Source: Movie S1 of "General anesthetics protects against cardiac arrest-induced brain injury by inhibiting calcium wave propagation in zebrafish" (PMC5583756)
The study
The authors stop the heart of living zebrafish larvae by pressing it with a glass micropipette, film neuronal calcium in the brain, and test whether pretreatment with general anaesthetics (midazolam or ketamine) changes what follows.

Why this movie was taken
It is the control for the cardiac arrest movie. In control larvae the pipette presses only the pericardium, not the heart. The larva is Tg(HuC:GCaMP5), 7 days post-fertilization, not anaesthetised, embedded on its side in 1% low-melting agarose. Neurons express the calcium sensor GCaMP5 (shown in grey, brighter when calcium rises). Single panel, lateral view of the brain, confocal, 10x objective, 26–28 °C. The paper gives acquisition as 1–2 Hz; the exact interval and playback sampling of this file's 150 frames are not stated. No clock, scale bar or region labels are visible in the supplied frames, and orientation is not marked.

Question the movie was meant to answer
What does neuronal calcium do, across the visible brain and over time, in a larva whose heart has not been stopped?

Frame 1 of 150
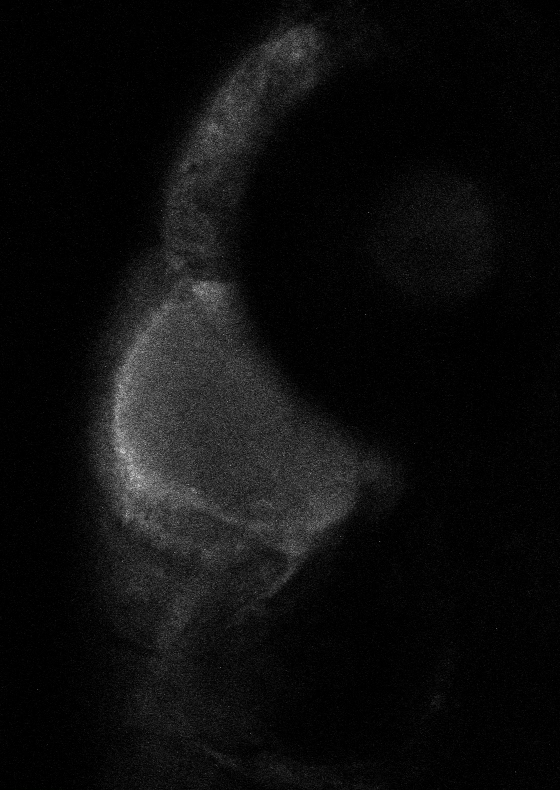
The larva's brain is presumably still supplied with blood, because only the pericardium is pressed, and its neurons appear to be at a low calcium baseline. HuC drives GCaMP5 in most differentiated neurons, so each region's glow combines calcium level with sensor expression and neuron density. From the anatomy, the forebrain probably forms the narrow arc bordering the pigmented, dark eye, with its faint lens. The large, evenly textured mass behind it is probably the optic tectum: its neuropil of axons and dendrites would give the smooth interior, and densely packed cell bodies the brighter margin. Cerebellum and hindbrain probably follow, dimmer, beside a dark rounded space likely to be the ear. A small knob between eye and ear could be a cranial sensory ganglion.

Normally, blood flow supplies the oxygen and glucose for ATP, which powers the Na⁺/K⁺ pumps and calcium extrusion that keep resting calcium low. Spikes and synaptic input raise it briefly through voltage-gated channels and receptors. In other work, loss of energy supply depolarises neurons in a spreading wave (PMC5736969). Here this movie tests whether handling, imaging and ordinary activity alone alter the signal.

No region stands out as a flooded or travelling bright domain. The brighter margins may simply reflect more sensor, and one frame cannot separate that from activity.

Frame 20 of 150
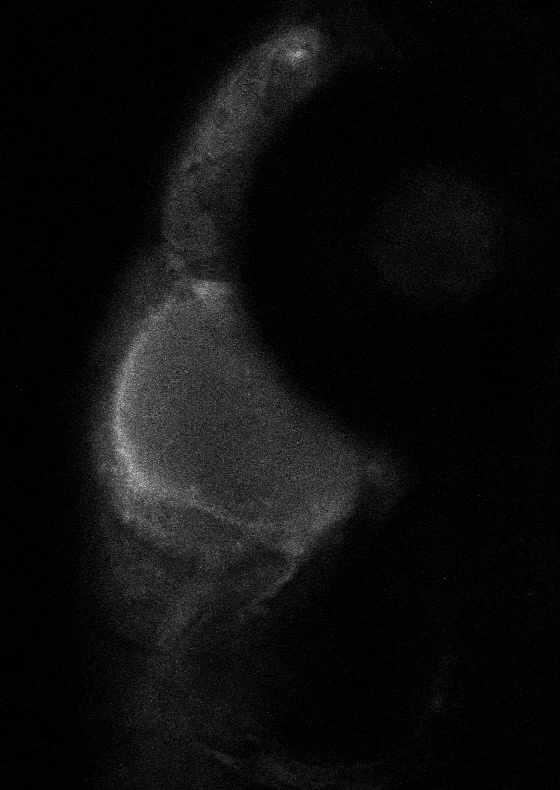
Small groups of neurons are probably firing in turn while the rest of the brain rests. At frame 5 the hindbrain streak behind the tectum brightens by about a quarter, together with a nearby cell-sized point, and both fall back by frame 6. At frame 20 a compact spot at the far front of the forebrain rises by nearly 40%. This position suits the olfactory bulb, where axon terminals cluster into glomeruli, or olfactory sensory neurons, which also carry this sensor in HuC:GCaMP5 larvae (PMC5856005), but the identity is a guess.

A burst of spikes opening voltage-gated calcium channels would produce such local rises. Tissue sliding sideways would dim one flank as it brightened the other, whereas these sites mainly brighten and the brain's outline stays in place. A small change of depth is harder to exclude.

The tectum holds its level. Its bright margin is equally bright throughout, which favours sensor and cell density, rather than a passing calcium rise, as the cause. Neither signal spreads, so there is no sign of widespread depolarisation.

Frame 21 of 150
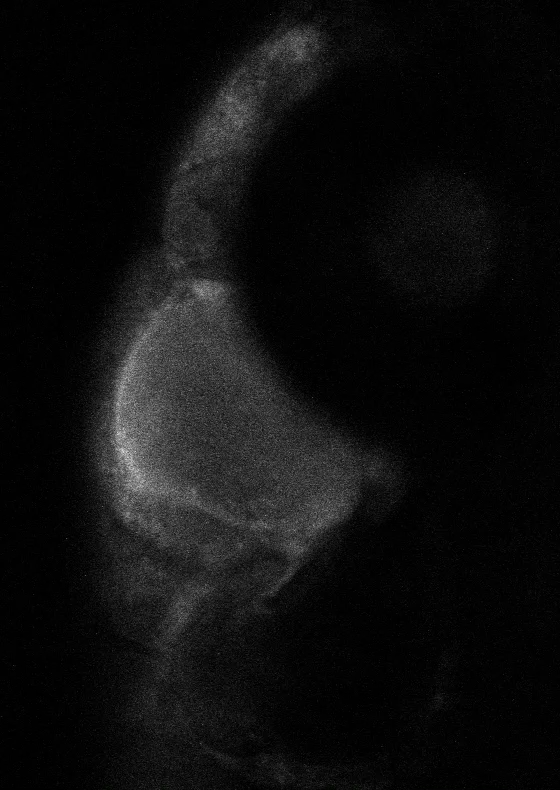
Neurons in the forebrain, tectum and hindbrain probably fire together. Within a single frame a patch in the probable telencephalon brightens by about 30%, the tectal neuropil beside the margin by about 25%, and the hindbrain streak by about a third. The hindbrain pattern is the one that brightened at frame 5, now joined by the tectum and forebrain. The spot at the forebrain tip fades at the same moment.

The tectum's outline stays where it was, and the active patches brighten without matching dark flanks, so a shared burst explains the frame better than sideways displacement. A brief change of depth could still add to it. In other larvae, activation of some spontaneous tectal assemblies accompanies tail movements (PMC6021757), and hindbrain neurons carrying the same kind of sensor follow swim bouts (PMC6134141). A swim attempt is therefore a plausible cause, but the tail is out of view.

The rises are separate patches rather than a moving front, and most of the tectal neuropil changes by only a few per cent. This looks like a network event, not an energy-failure depolarisation.

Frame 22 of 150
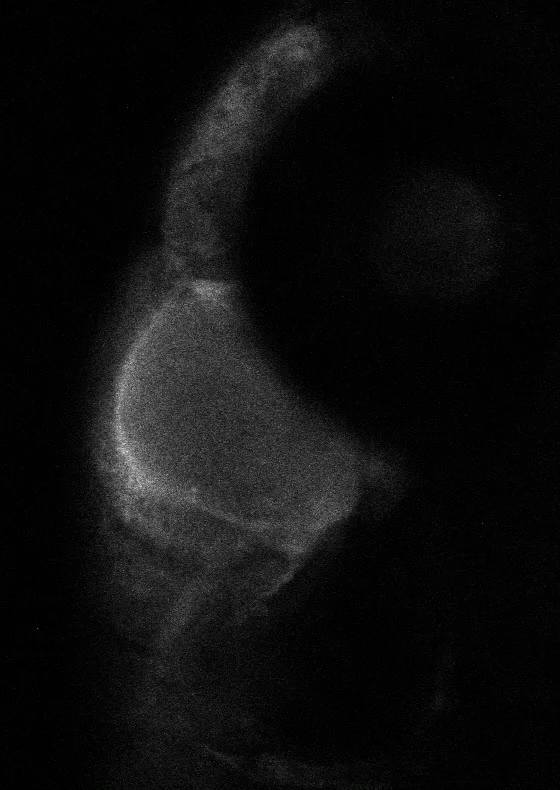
The neurons that fired together are returning to baseline. From frame 21 to 22 the tectal neuropil patch loses nearly all of its rise and the hindbrain streak most of it, while the telencephalic patch keeps part of its glow. The tectal outline and rear boundary stay in place.

Repolarised neurons would be closing their voltage-gated channels while pumps and exchangers clear calcium. That clearance needs ATP, so prompt recovery would fit a perfused brain. The slower fall in the forebrain may mean that its cells fired longer or cleared calcium more slowly. The lens, which has no neurons, brightens slightly at frame 22. An eye movement could do that, and would suit a coordinated motor attempt, but no movement of the body is visible here.

No bright front spreads and no region stays flooded.

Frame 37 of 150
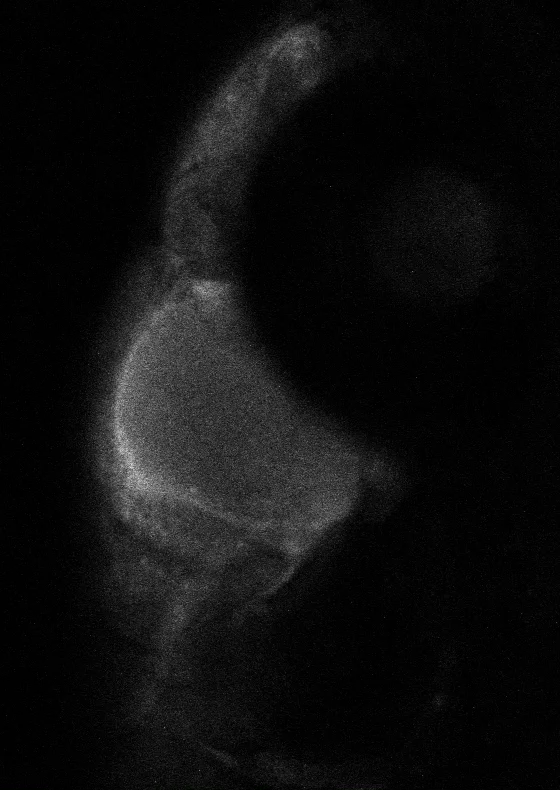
Small groups of neurons fire briefly against a slowly brightening background. The forebrain tip flashes at frame 27 by about a quarter and at frame 36 by nearly 40%. At frame 37 the hindbrain streak and the cell-sized point beside it rise by about a fifth, repeating the pair seen at frame 5. The same sites being recruited again favours an active cell group or fibre tract over chance passage through focus. This time the tectal band does not join in.

From about frame 32 the tectum and cerebellum brighten together by roughly 5%. Their fine texture changes over the same frames, so the brain is probably settling into a slightly different plane. A true rise in resting calcium cannot be excluded from brightness alone.

The local events pass quickly and do not invade neighbouring regions, as expected if neurons hold their membrane potential and clear calcium as fast as it enters. The movie does not measure ATP or blood flow.

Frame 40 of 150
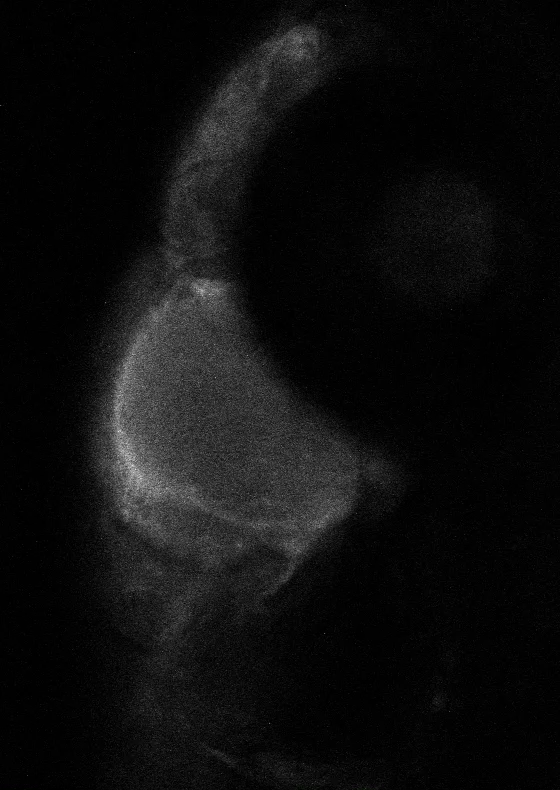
Neurons or axons in the hindbrain are settling back after a brief, local rise in calcium. The streak behind the tectum and the point beside it, bright at frame 37, lose most of their rise by frame 38 and are near baseline by frame 40. At frame 38 a small patch farther back in the forebrain brightens by about a fifth, then fades too.

Repolarisation would have closed voltage-gated calcium channels while pumps and exchangers removed the calcium. GCaMP5 releases calcium slowly enough that its glow outlasts the spikes, which fits the remnant at frame 38. The hindbrain holds reticulospinal and other motor-related neurons, but the streak's identity and any link to swimming remain guesses.

The tectum dims by one or two per cent overall by frame 40, too evenly to be a burst ending there. Recovery within a few frames, without spread, fits ordinary activity rather than a sustained calcium overload.

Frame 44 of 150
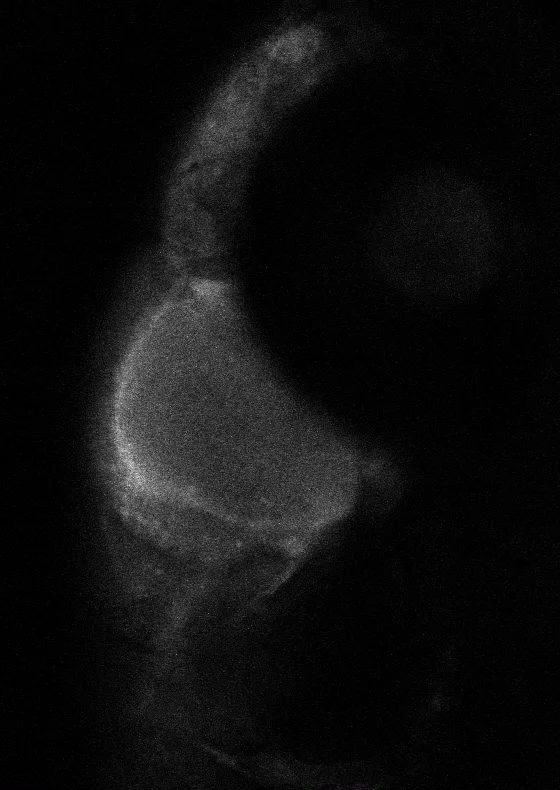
Small forebrain groups probably fire in succession. A tiny spot at the forebrain tip brightens at frame 41, is weaker at frame 42 and is gone by frame 43. Its size would suit a few axon terminals, perhaps in an olfactory glomerulus, and its stepwise fading suits GCaMP5 as calcium is cleared. At frame 42 a patch in the arc behind the tip, probably telencephalon, rises by about a quarter, and at frame 44 that region is moderately brighter again.

A small area at the front of the tectal neuropil also rises, by about 15%, at frame 44. The rest of the tectum keeps its level, so no large synchronous calcium rise crosses that population. These flashes differ in place and time, which points to independent small groups rather than one displacement of the whole brain.

No calcium front spreads from any of these sites.

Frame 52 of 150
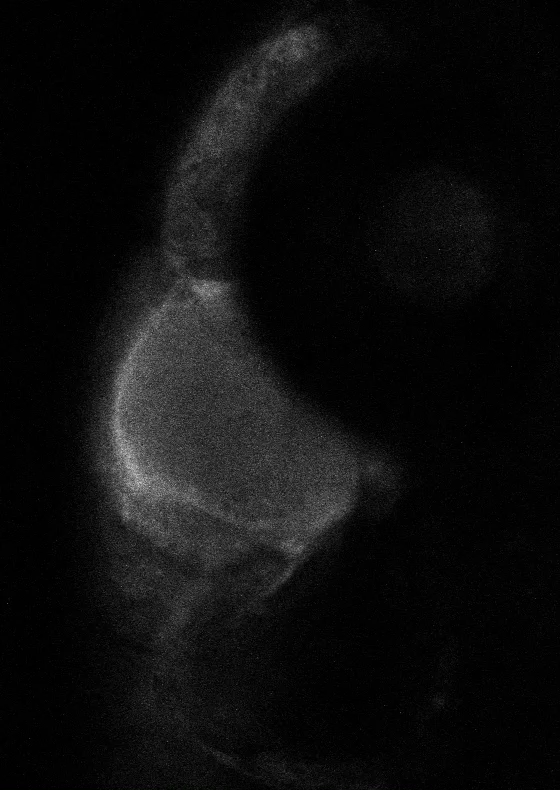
A group of telencephalic neurons probably fires strongly. A patch in the forebrain arc brightens by about 40% at frame 45 and is almost back to baseline at frame 46, while the forebrain outline and the darker tissue behind it stay in place. It lies close to the patch that took part at frame 21, but this time the tectal band and hindbrain do not flare with it, so the forebrain group can be active on its own.

The rear of the tectal neuropil is mildly brighter at frame 50. From frame 50 to 52 the tectum, cerebellum and even the lens then dim together by about 5% or less. Lens cells are not neurons, so a small change of plane or of illumination explains that step better than calcium.

No region remains bright, which fits neurons that stay polarised and keep extruding calcium. Brief or sparse spikes could still escape this slow sampling and low magnification.

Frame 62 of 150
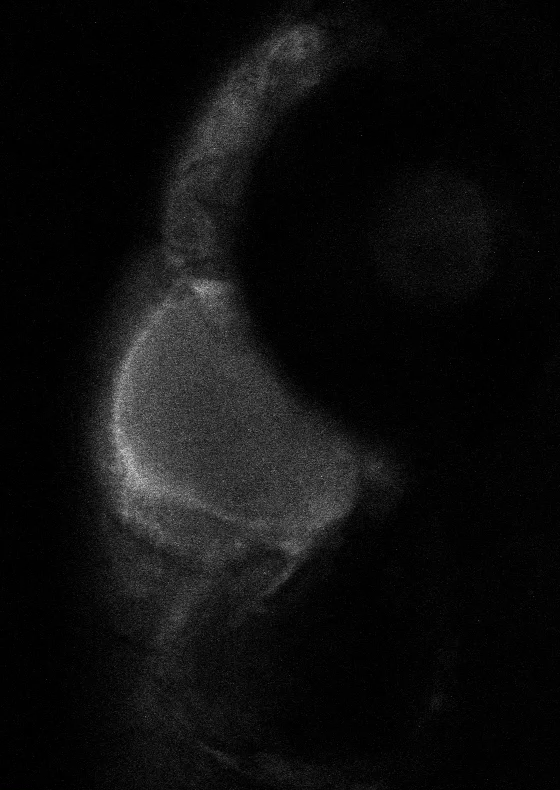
A small area of neuropil at the front of the tectum probably fires briefly. It brightens by about 17% at frame 55 and is back at baseline by frame 56, while the tectal outline holds its place. It lies well forward of the band that flared at frame 21, which does not change here, so a different local circuit is active. Shared synaptic input to dendrites and local axons could open their calcium channels together; whether that drive is spontaneous or visual is unknown.

At frame 56 a diffuse patch farther back in the hindbrain, level with the ear, rises by about a third for one frame. Its separate place and timing suggest another small group rather than spread from the tectum.

From frame 60 to 62 the tectum, cerebellum, forebrain and lens all brighten by a few per cent. Because the lens joins in, this is probably a change of plane or illumination, not a second burst. Neither local event fills its region or advances into neighbours.

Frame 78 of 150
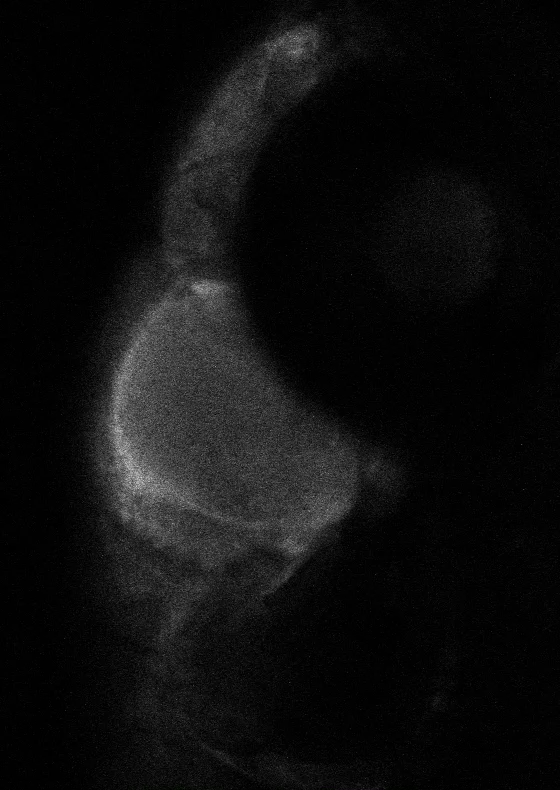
Brief local events continue in the forebrain and hindbrain while the tectum stays quiet. At frame 66 a patch toward the back of the forebrain arc rises by nearly 30%. At frames 68 and 69 diffuse tissue in the caudal hindbrain, level with the ear, brightens by about 30 to 40%, in roughly the region active at frame 56. The cell-sized point near the hindbrain streak flashes alone at frame 74, having been bright with the streak at frames 5 and 37. It may be a neuron that joins the group but can also fire by itself.

The forebrain tip keeps one underlying pattern, in which different small spots brighten at different frames. Active olfactory terminals could do this, though small depth changes could contribute.

The tectal neuropil is slightly brighter through the middle of the interval and then eases back with the other regions, without a regional event. No sustained rise is accumulating and no front is spreading, even after this longer period of imaging.

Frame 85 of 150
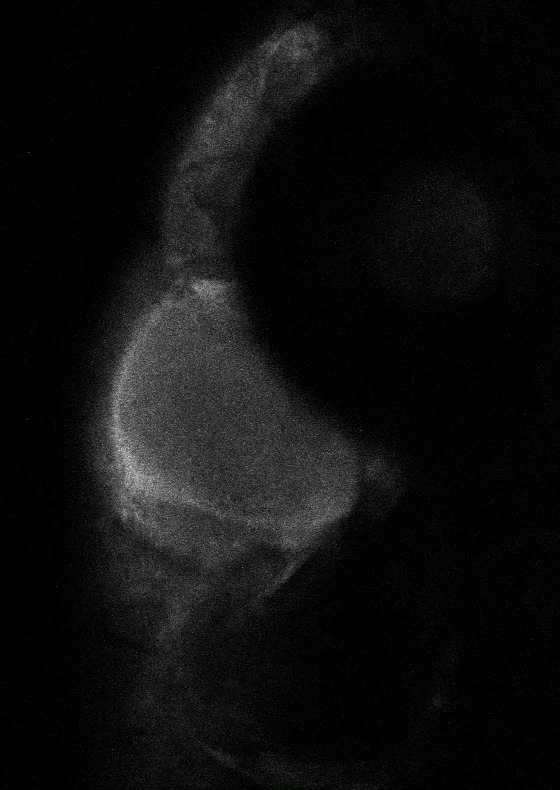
A small group of forebrain neurons probably fires briefly while the rest of the brain stays near its calcium baseline. A compact cluster in the arc behind the forebrain tip, likely in the telencephalon, is indistinct through frame 83, brightens by about a third at frame 84 and has largely faded by frame 85. A second, smaller spot appears slightly farther back at frame 85. The forebrain outline and the darker tissue behind the cluster hold their places, so short calcium rises in neighbouring cells are more likely than movement through focus. The change from one site to the next could reflect activity passing between connected cells, but two frames cannot show that.

The forebrain tip keeps its usual lobed pattern, with no clear event.

The tectum brightens by only one or two per cent by frame 85, evenly across its neuropil and in step with the cerebellum, so no tectal group stands out. The forebrain signal does not spread, and nothing suggests widespread depolarisation.

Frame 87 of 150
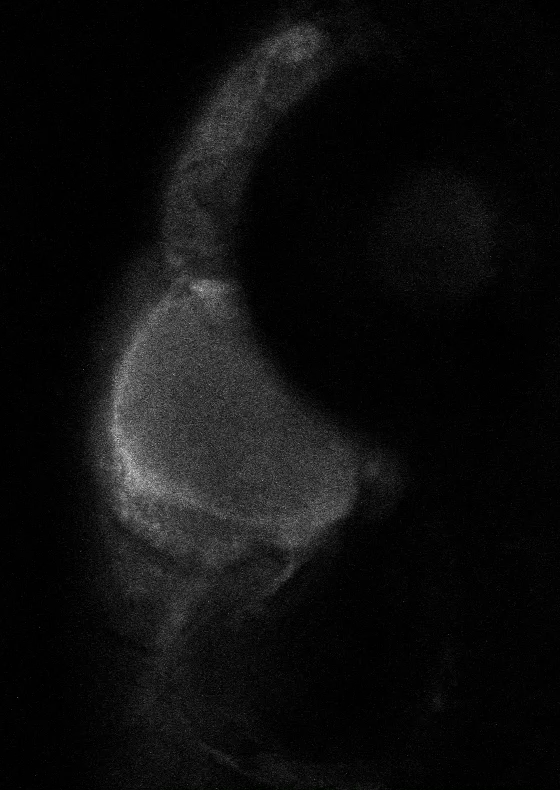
The larva's brain probably shifted slightly in depth, while a few forebrain cells may have fired. From frame 86 to 87 the tectum, cerebellum and lens dim together by a few per cent, and the fine line at the tectum's rear lower edge is hooked at frames 86 and 87, where it was straight at frame 85. Lens cells are not neurons, and firing would not change an outline, so a small change of plane explains this step best.

A compact spot just behind the forebrain tip brightens at frame 87 by about 40% while the arc around it is smoother. It rises as the rest of the brain dims, so it does not simply follow the shared change. A brief burst in a few cells or terminals is possible, but arriving with a shift of plane it is not secure.

The telencephalic cells active at frames 84 and 85 are quiet. The tectal neuropil remains even, with no regional rise or spreading front, consistent with neurons that remain polarised and keep calcium low.

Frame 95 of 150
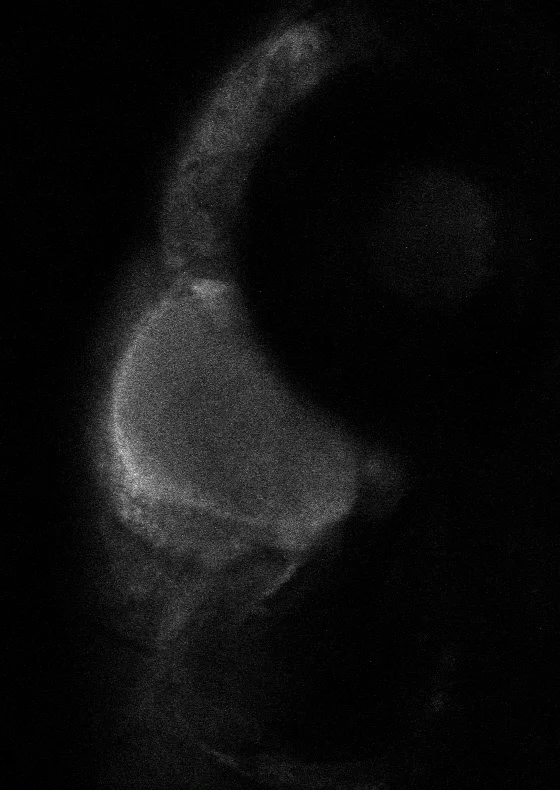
A few forebrain neurons may have fired briefly while the rest of the brain stayed close to its calcium baseline. A tiny spot in the arc behind the forebrain tip, probably in the telencephalon, is absent through frame 92, bright at frame 94 and gone as a distinct point by frame 95. It lies in roughly the same region as the cluster at frame 84, which makes sparse local firing somewhat more credible. Surrounding tissue at frame 95 also has a different texture, so a cell passing through focus remains possible.

The tectal neuropil looks slightly brighter beside the margin than in its centre by frames 94 to 95. Weak shared input to dendrites there could produce this, but the difference is close to flicker. The hooked line at the tectum's rear lower edge is straight again from frame 88, and the hindbrain streak fades by frame 95, both consistent with small focal movements.

Nothing spreads or stays flooded, consistent with neurons that remain polarised.

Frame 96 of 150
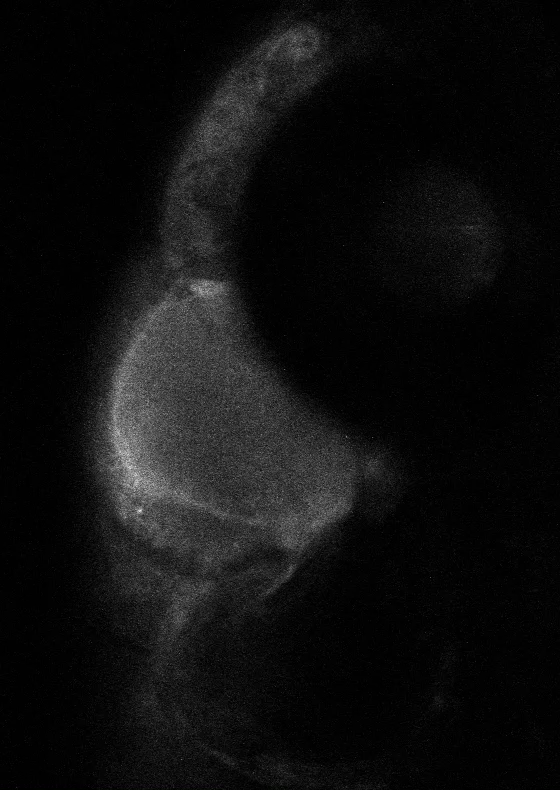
Neurons in the tectum and hindbrain probably fire together again. Within one frame the tectal neuropil beside the margin brightens by about 27% and the hindbrain streak by about a third, in nearly the same patches as at frame 21. The repeat of the same two-part pattern favours a shared network burst. A point about the size of a cell body, just behind the tectum's rear boundary in the caudal tectum or cerebellum, also nearly doubles, so at least one neuron there may belong to the event. The telencephalon, active at frame 21, does not take part.

The brain's outline does not shift sideways measurably. The lens does change, gaining a bright line and a clearer rim. Lens cells are not neurons, so the eye probably moved, alone or with a small change of depth that could add to the brain signal. A swim attempt with an eye movement would fit, but no body movement is seen.

The rest of the tectal neuropil rises only slightly, and no front spreads.

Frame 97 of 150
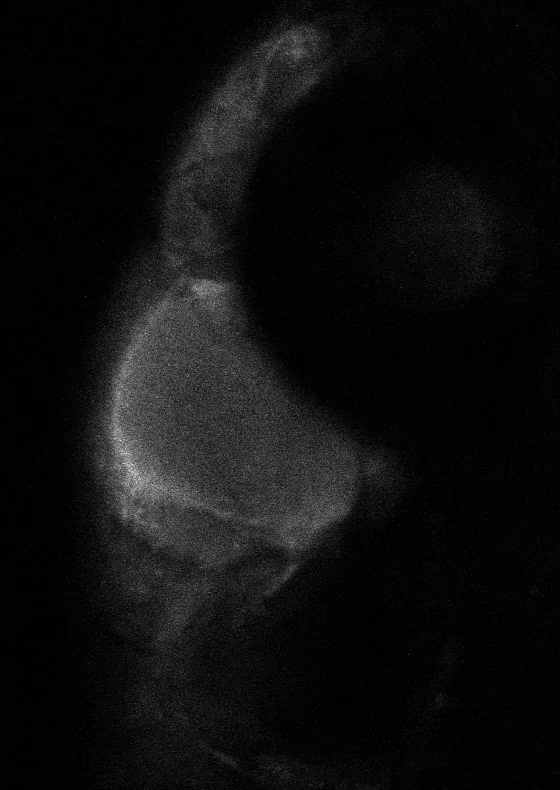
The neurons that fired together at frame 96 return to baseline within one frame. The tectal neuropil patch loses its whole rise, and the hindbrain streak nearly all of it, while the tectal outline stays in place. Repolarisation and calcium extrusion would do this.

The point behind the tectum's rear boundary also drops to its earlier level. A single cell clearing calcium after a short burst is a reasonable explanation, since neighbouring texture is little changed. The lens loses its bright line and clear rim in the same step, so the eye has probably settled back, and a small reversed change of depth could account for some of the dimming.

The tectal neuropil keeps its even level elsewhere. No sustained or spreading calcium rise follows the event, as expected if the neurons remain polarised and their pumps keep working.

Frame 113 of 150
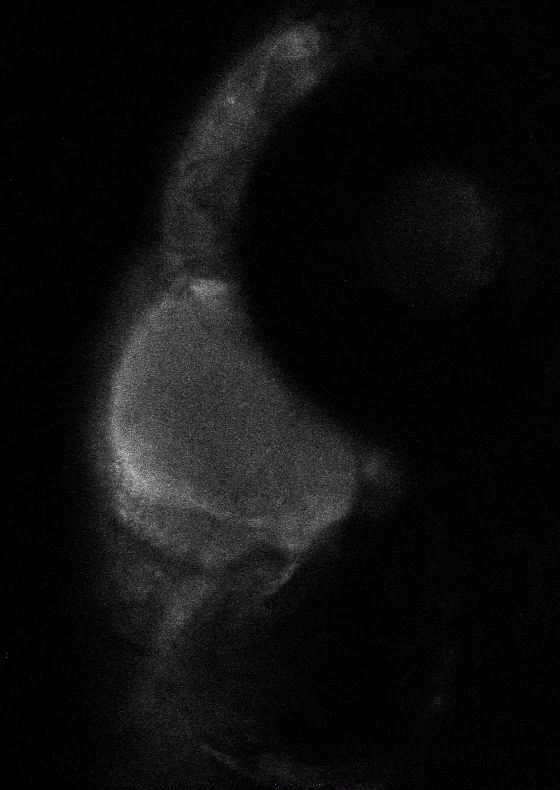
Neurons in the tectum and hindbrain probably fire together for a third time at frame 113, after sparser events. The cell-sized point behind the tectum's rear boundary, active at frame 96, brightens again at frames 103 and 104 and weakly at frames 109 and 110. It returns to the same place without an accompanying change in the tectum, so one neuron bursting repeatedly explains it better than passage through focus. Small spots also flash near the forebrain tip at frame 105 and in the telencephalon at frame 107.

At frame 113 the hindbrain streak rises by about 30% and the rear of the tectal band by nearly 20%, overlapping the patches of frames 21 and 96. A tiny telencephalic spot joins in, within a cell's width of the cluster seen at frame 84. The tectum's outline moves little, while the lens brightens slightly, so an eye movement or small depth change may accompany the burst. A swim attempt could drive it, but this is a guess.

The neuropil as a whole does not flood, and no front spreads.

